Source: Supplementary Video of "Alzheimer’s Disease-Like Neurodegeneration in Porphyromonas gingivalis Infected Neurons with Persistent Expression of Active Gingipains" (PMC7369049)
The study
The authors add the anaerobic bacterium Porphyromonas gingivalis to cultures of neurons derived from human induced pluripotent stem cells, kept in low oxygen, and examine what happens to the bacteria and the neurons over the following days.

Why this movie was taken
It is live imaging of the bacteria together with acidic organelles in infected neurons, about 24 h after bacteria were added. Red: P. gingivalis, labelled with a fluorescent membrane dye before infection. Green: LysoTracker, a dye for acidic organelles such as lysosomes. Blue: NeuO, a live dye for neurons. The methods also mention a nuclear dye for live imaging; its display colour is not stated. Single panel, with two fixed white outlines: 1 on a neurite, 2 on a cell body. Each frame is a maximum projection of a confocal stack; stacks were taken every 30 s for 1 h. No clock is visible in the frames seen, and the 95 frames do not exactly match that timing. A scale bar is drawn but its length is not given.

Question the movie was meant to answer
Where are the bacteria relative to the LysoTracker-stained organelles in neurites and cell bodies, and does this relation change over time?

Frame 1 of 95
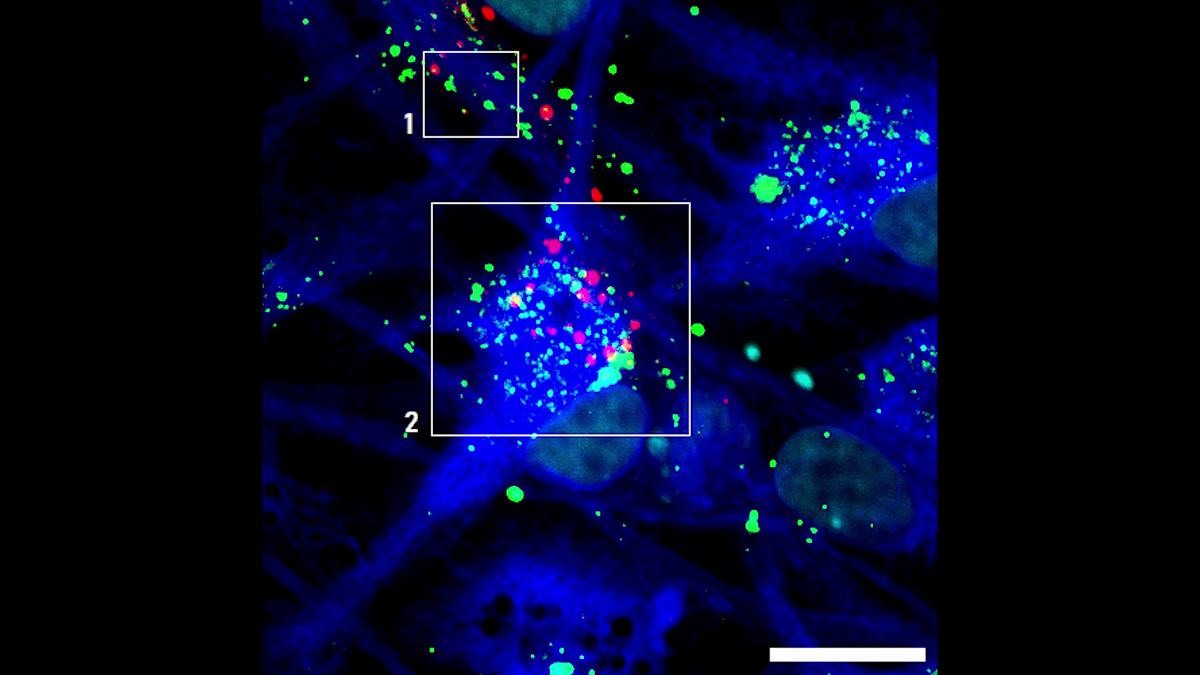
A human neuron carries bacterial label within its cell-body outline, and this experiment asks whether its degradative system has captured the invaders. Neurons normally send endocytosed and autophagic cargo into organelles acidified by the V-ATPase, which mature and fuse with lysosomes as motors carry them along microtubules between neurites and soma. LysoTracker reports that acidity, not digestion itself. In gingival epithelial cells, most P. gingivalis sits in autophagic vacuoles, a minority lies free in the cytosol, and only about 20% meets a lysosomal marker [PMC5955440], so bacteria here could lie inside or outside acidic compartments.

About 24 h after infection, the strongly NeuO-labelled neuron in outline 2 holds many small acidic organelles, plus a large cluster beside its nucleus, probably a perinuclear lysosome pool. Roughly a dozen larger bacterial bodies and several smaller specks are scattered among them. About half touch some LysoTracker signal, most clearly beside that cluster and on the opposite side of the soma, but the soma is so crowded that, away from the cluster, random stacking would give nearly as much overlap. In outline 1, the neurite region holds two bacterial bodies: a larger one mostly apart from acidic organelles, and a smaller one already paired with acidic signal. The neighbouring soma, rich in acidic organelles, shows almost no bacteria, so infection is uneven.

Because depth is projected, overlap could mean stacking rather than enclosure; shared movement would be stronger evidence. The smallest bacterial-dye specks may be shed vesicles or fragments, and one frame cannot show viability.

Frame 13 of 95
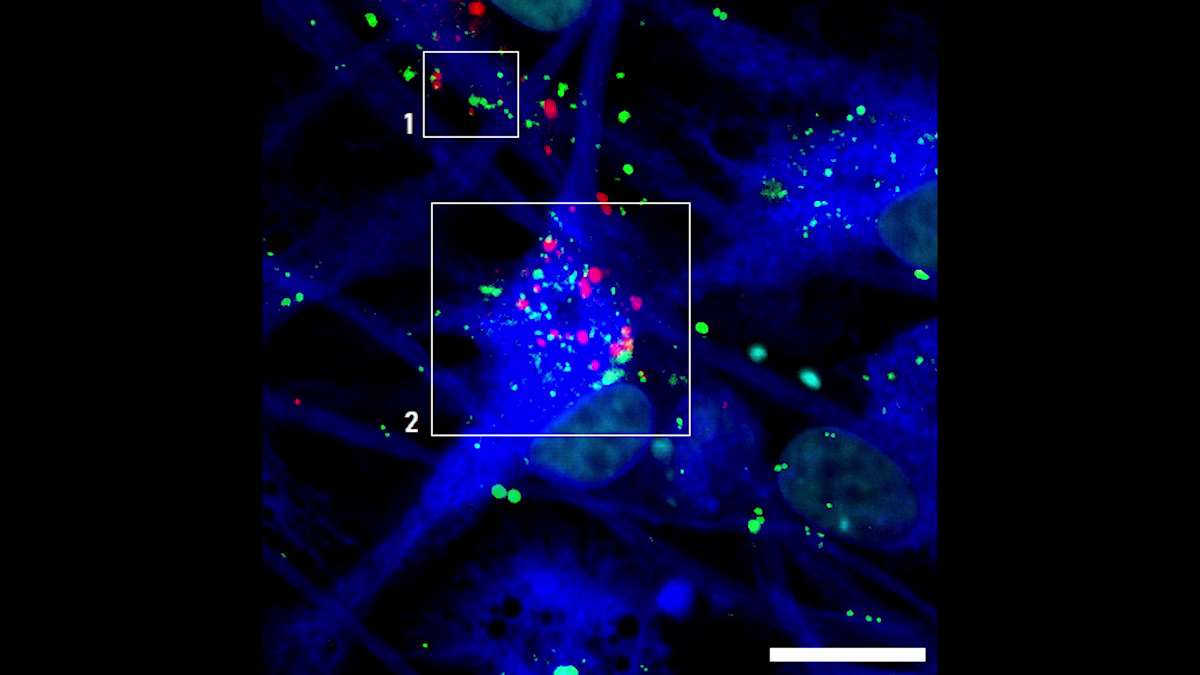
The neurons lose LysoTracker signal across the field while the bacterial label persists. Over about seven stack intervals, signal from small acidic organelles falls by about half in outline 2 and the perinuclear cluster shrinks. The neighbouring soma, nearly free of bacteria, loses about 60%, its large acidic cluster becoming a faint speckled patch. That argues against a purely local bacterial effect. Photobleaching is the simplest explanation; light stress or a culture-wide rise in lysosomal pH could also contribute.

Most bacterial bodies in the infected soma barely change position, whereas acidic organelles in the neurite in outline 1 rearrange into a short chain, probably through microtubule transport. The smaller bacterial body there keeps its acidic partner, and the larger one overlaps acidic signal on and off as organelles pass. Bacteria beside the perinuclear cluster still overlap with LysoTracker, strengthening the case for close association there. Overlap on the opposite side weakens as the dye fades, so its loss cannot be read as bacterial escape or failed acidification. The persistent membrane dye likewise does not demonstrate survival.

The movie blends neighbouring stacks, so a body that shifts between two of them appears twice, as the larger bacterium in outline 1 does at the end; such pairs are not division.

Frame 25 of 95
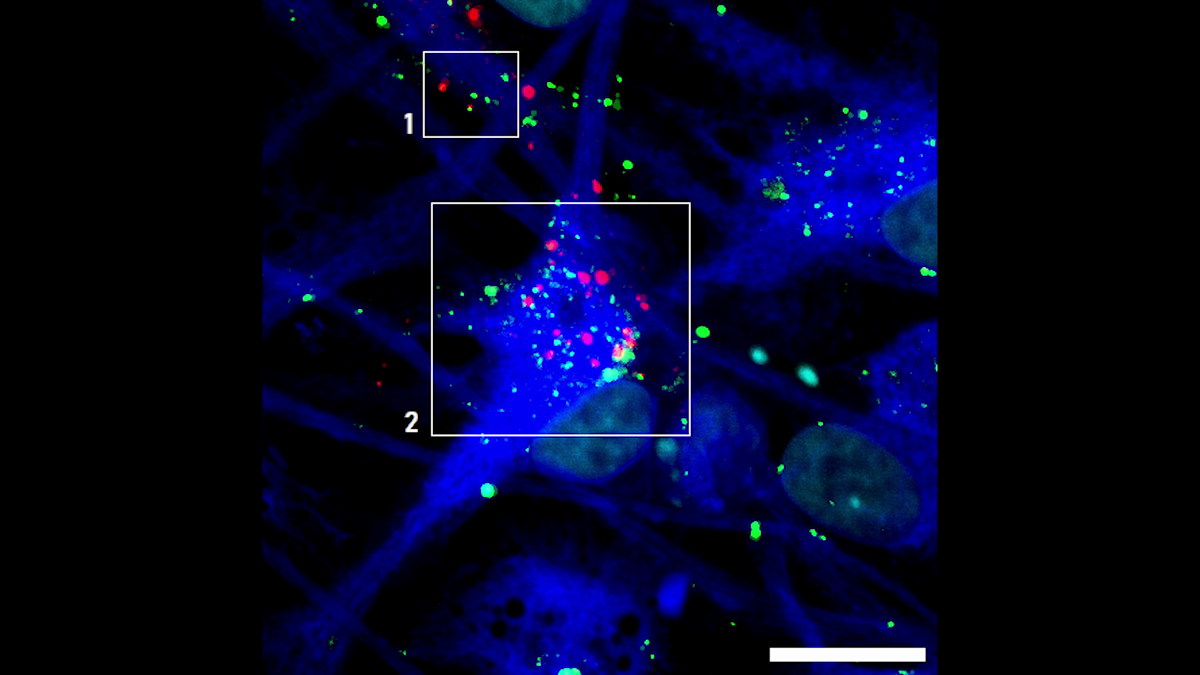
The neurons keep redistributing their acidic organelles, while most bacterial bodies in the infected soma stay nearly fixed. In outline 1 the acidic chain breaks into separate puncta, so it was a passing arrangement, consistent with stop-and-go microtubule transport. The smaller bacterial body beside it stays paired with acidic signal as these puncta come and go, which is hard to explain by chance stacking. Just outside that outline, a large bacterial body shifts a little more than its own length early in the interval and then stays nearly still; it could be carried in a compartment or displaced with the neurite.

The perinuclear bacteria keep their LysoTracker overlap, supporting a lasting association with part of the acidic pool. Near the upper tip of the soma, another bacterium overlaps an acidic spot only briefly, so passing contact or stacking is likelier than stable capture.

The earlier loss of LysoTracker has largely levelled off, including in the neighbouring soma. This argues against progressive deacidification; dye exchange may now be offsetting bleaching. Beside the thick lower process, a large acidic body makes one small jump and then holds its place.

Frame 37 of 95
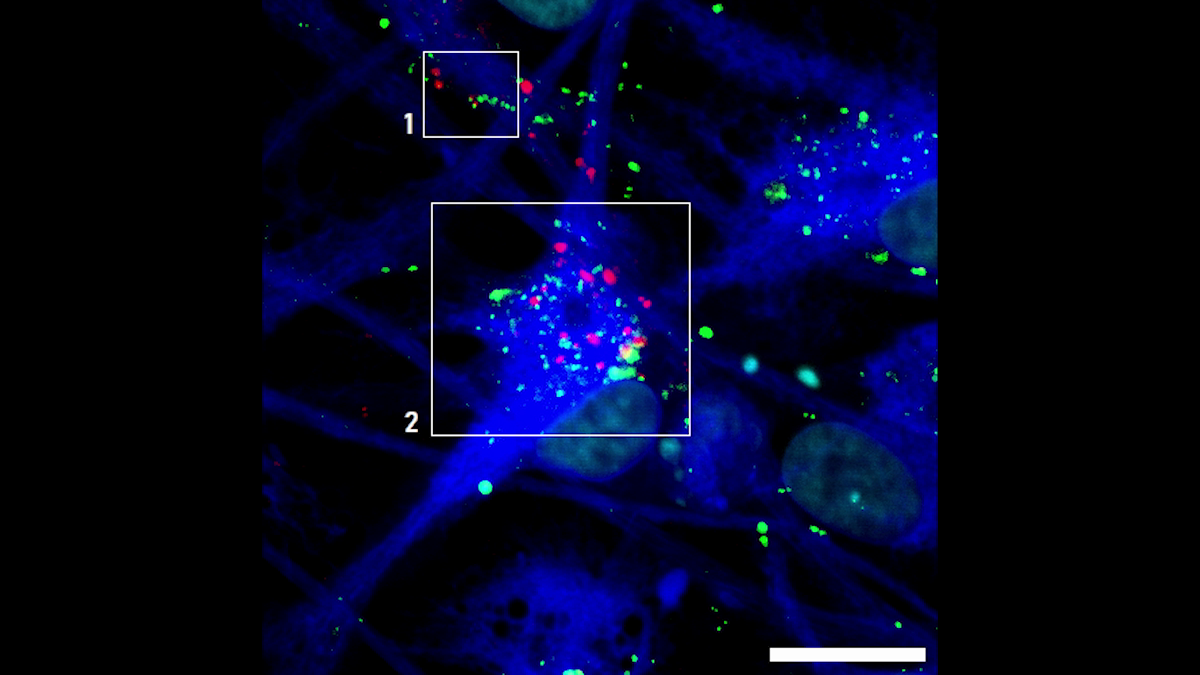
The neurons keep moving acidic organelles past bacteria that mostly stay put. The infected soma shifts slightly with its nucleus, and its bacteria move with it in nearly the same pattern, as expected if they are held in crowded cytoplasm or in poorly motile compartments. The perinuclear overlap persists through this shift. Because everything there moves together, this fits continued association but does not prove enclosure.

Over the process above the soma, a bacterial body moves about its own length away from the cell body, mainly late in the interval. Its two copies at the end are one body caught at successive positions, so it is still moving rather than dividing or being joined by another.

In outline 1, the larger bacterium gains LysoTracker overlap, then has lost it by the end, suggesting passing contact or stacking. The smaller one keeps its acidic signal throughout, so the two bodies in one neurite relate differently to the acidic pool. Nearby, acidic puncta line up again along almost the same path, probably a shared microtubule track, so the earlier chain was more than a chance arrangement. Overall LysoTracker signal stays roughly steady, supporting the plateau.

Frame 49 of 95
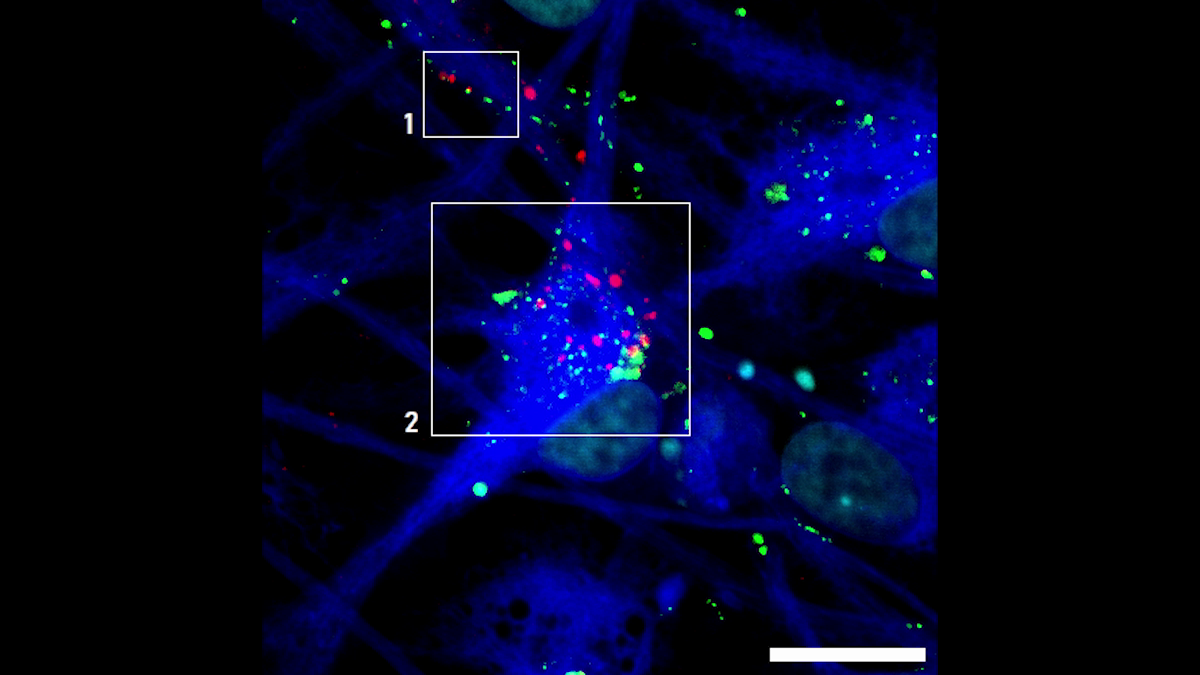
The neurite in outline 1 moves a bacterial body and its acidic partner together. The smaller body shifts by several of its own widths, toward the larger bacterium, and keeps its LysoTracker signal throughout, while the acidic chain beside it thins into spaced puncta. Shared movement favours one compartment or a tether over stacking, though a shift of the whole neurite could contribute.

In the infected soma, the bacterium opposite the perinuclear cluster shows clearer LysoTracker overlap late on, and the perinuclear overlap persists. Most other bacteria stay separate and nearly fixed, but one at the soma's margin moves about a body length toward the perinuclear cluster, so not every bacterium is immobile. The bacterial body over the upper process drifts farther from the soma and then halts as one compact signal, without the steady run expected of long-range transport.

Small acidic puncta become somewhat dimmer in both this soma and its nearly bacteria-free neighbour, so the plateau was not complete. Shared loss again favours bleaching or a culture-wide change over a local bacterial effect.

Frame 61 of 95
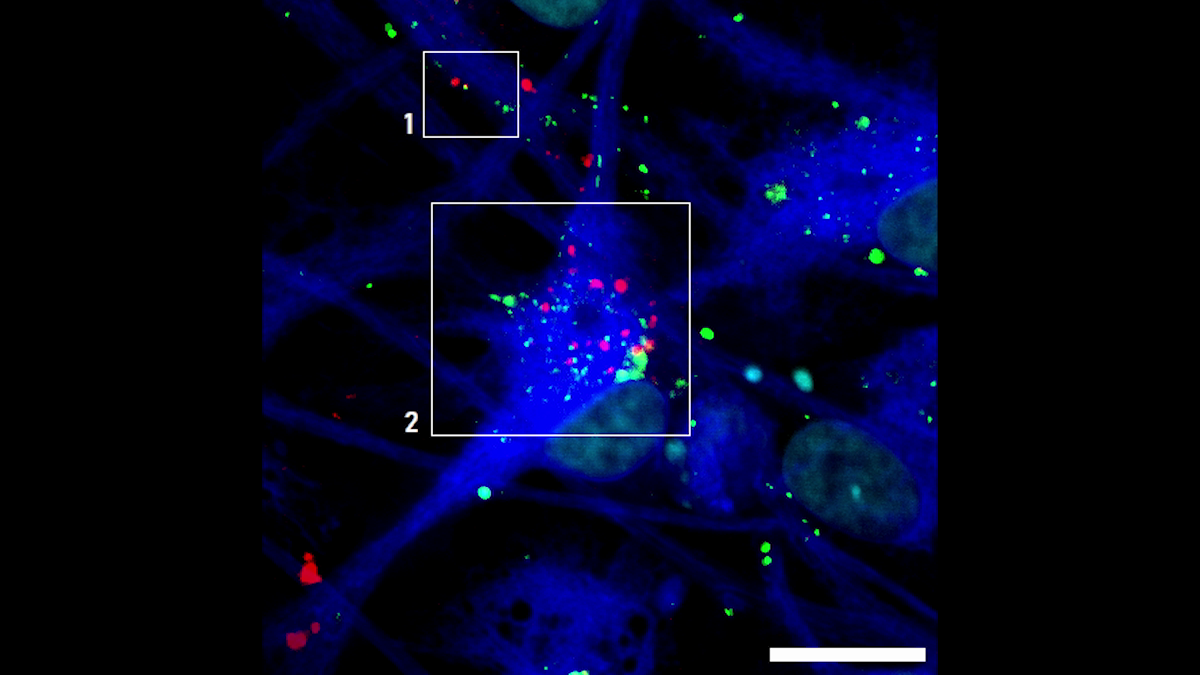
A bacterial-dye-positive clump sweeps past the culture while the bacteria inside the infected neuron stay nearly fixed. It crosses neurites and empty spaces without following a process and covers nearly three times the cell body's length in about seven stack intervals, changing shape as it goes. P. gingivalis is non-motile, so this is probably an extracellular aggregate, or dye-bearing debris, carried by the medium. Its paired copies are one moving clump shown at two successive stacks, not two separate clumps.

In outline 1, the small bacterial body keeps its acidic signal throughout and comes to lie beside the larger bacterium, which stays mostly free of it, while nearby acidic puncta leave their spaced line and gather farther along. The perinuclear overlap also persists. Opposite it, the bacterium loses its LysoTracker overlap early. That contact had lasted, though weakly, since the start, so with the dye fading this could be real separation or an acidic partner too dim to see. At that margin, a compact acidic mass loosens into a smaller body with trailing puncta, consistent with a lysosome cluster rearranging, though splitting is not resolved. In the process above the soma, a rod-shaped acidic organelle starts moving toward the cell body late in the interval.

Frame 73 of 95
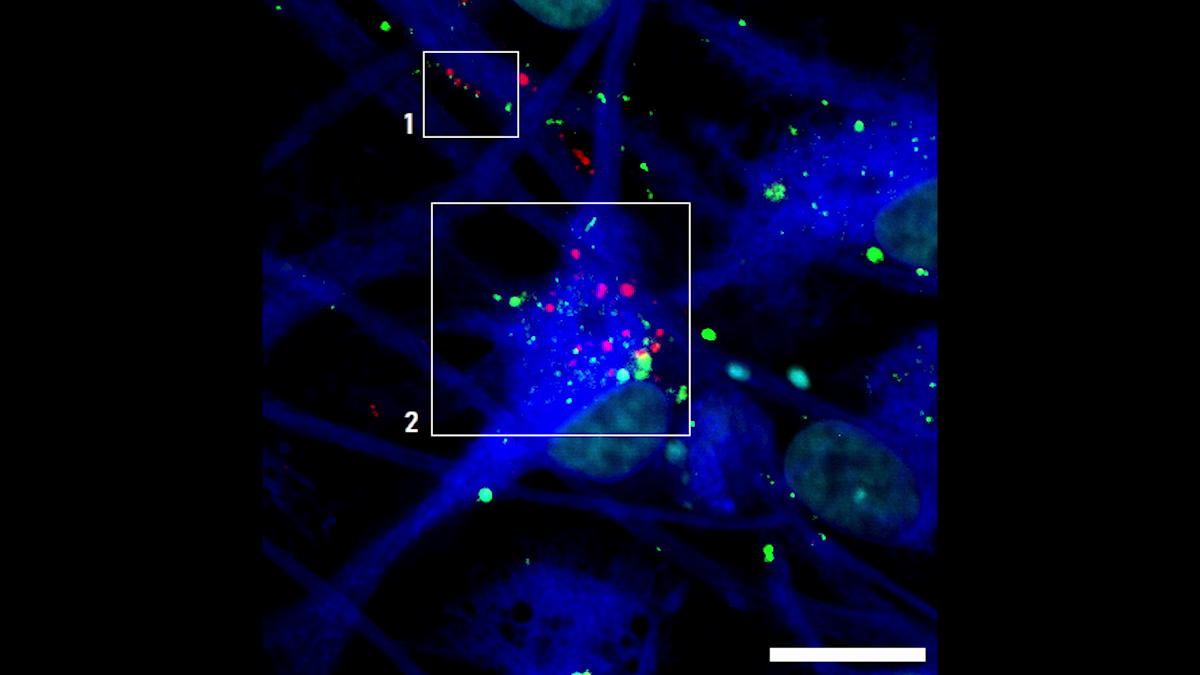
A rod-shaped acidic organelle travels down the process above the infected soma and enters the cell's tip, so this neuron is still delivering degradative organelles to its cell body. It runs toward the soma, steps back once, pauses near the entrance and then crosses. The apparent pair is one rod shown at successive positions. Its back-and-forth run with net inward progress fits microtubule transport with dynein prevailing over kinesin, as lysosomes commonly move in both directions [PMC9452499]. The rod does not visibly carry bacterial label.

The bacteria in the soma remain nearly fixed. One at the soma's margin moves about a body length closer to the perinuclear acidic cluster, overlapping acidic signal briefly but not keeping it, while the existing overlap at the cluster persists.

In outline 1, the two adjacent bacterial bodies move apart along the neurite at the end, and the smaller one takes its acidic signal with it; the alternating row mixes their old and new positions. This separates two bodies that had come together, so it is not division, and the small body's pairing survives the move. The compact bacterial signal beside the upper process likewise spreads into a row because it shifts between stacks with small bacterial-dye specks around it.

The passing clump leaves early, supporting extracellular drift.

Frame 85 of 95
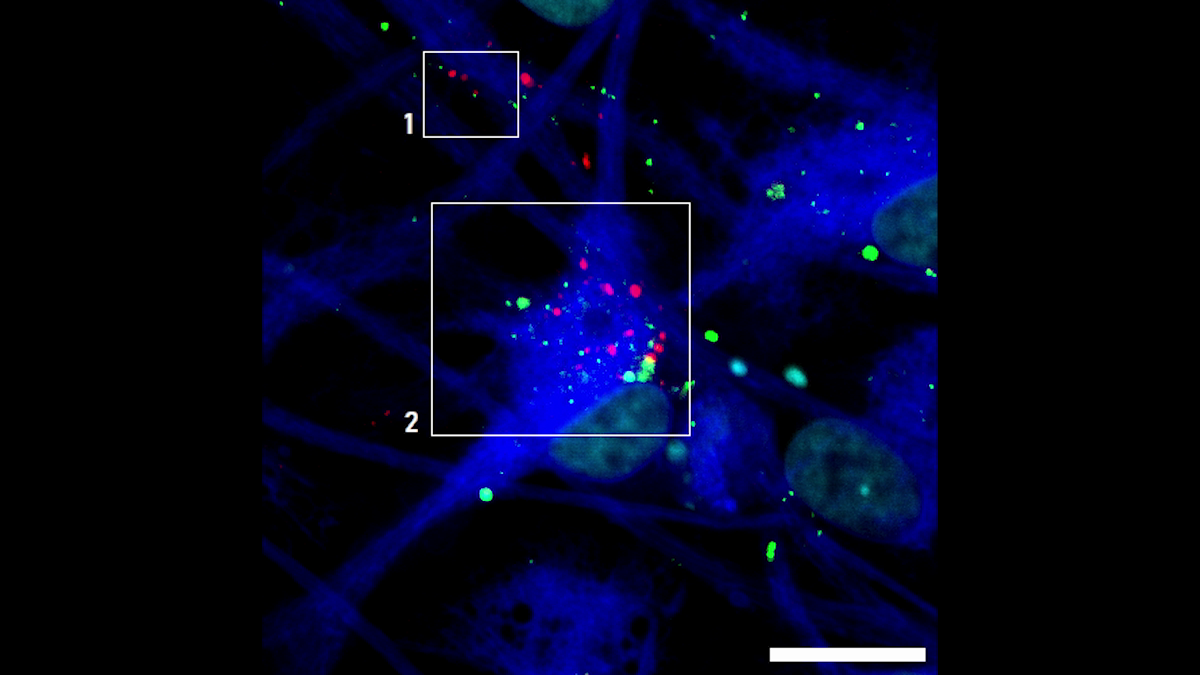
The neuron carries its arriving rod-shaped acidic organelle past a bacterium at the soma's tip without lasting capture. The rod passes along one side of the bacterium, briefly overlaps it, and then lies on its other side; by the end it can no longer be distinguished. It may have moved deeper, changed shape or dimmed. The bacterium itself moves slightly farther into the soma than its neighbours, perhaps nudged by this traffic or carried along the same route. The other bacteria largely keep their arrangement as the surrounding cytoplasm shifts, and the perinuclear overlap persists.

In the process above, a small bacterial-dye speck appears beside two acidic puncta and moves toward the soma along the NeuO-labelled path, without lasting acidic signal; by the end a similar speck lies much farther from the soma. Some bacterial material, perhaps a small bacterium or a shed vesicle, can therefore move within a neurite while larger bodies stay put. If it is one speck, it has reversed direction.

In outline 1, the small bacterial body approaches the larger one again and still carries acidic signal, now fainter. The signal beside the upper process becomes compact.

Small acidic puncta thin further in both this soma and its nearly bacteria-free neighbour, again favouring bleaching or a culture-wide change over a local bacterial effect.

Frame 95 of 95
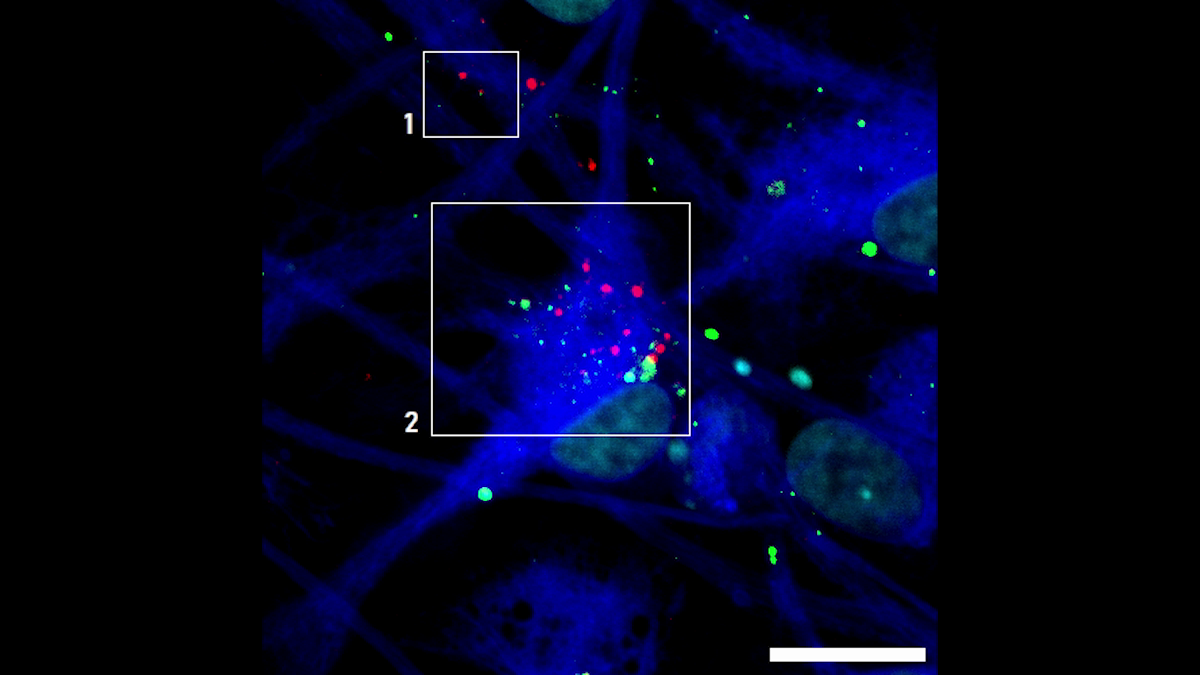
The infected neuron ends the recording with its bacteria still mostly separate from acidic organelles. Those in the soma nearly hold their pattern over this last interval, and the bacterium at the perinuclear cluster keeps its LysoTracker overlap. In outline 1, the small bacterial body still overlaps or touches faint acidic signal at the end. A loose acidic cluster at the soma's edge near the nucleus draws into a compact body, probably organelles regrouping.

Small acidic puncta fade further in this soma and its nearly bacteria-free neighbour, whose large acidic cluster also becomes patchier. The bacterial label has faded as well: many bodies, in soma and neurite alike, show only about a third to three-fifths of their starting labelled area. Bleaching of the membrane dye explains this most simply, so it cannot be taken as digestion.

Across the recording, two associations last, at the perinuclear cluster and in the neurite, while others are transient or fade, and the bacteria do not progressively enter LysoTracker-positive organelles. The rest could lie in the cytosol or in weakly acidic compartments, which the fading dye would increasingly miss. The movie therefore cannot distinguish lysosomal escape from delayed maturation, or show whether associated bacteria are being digested.

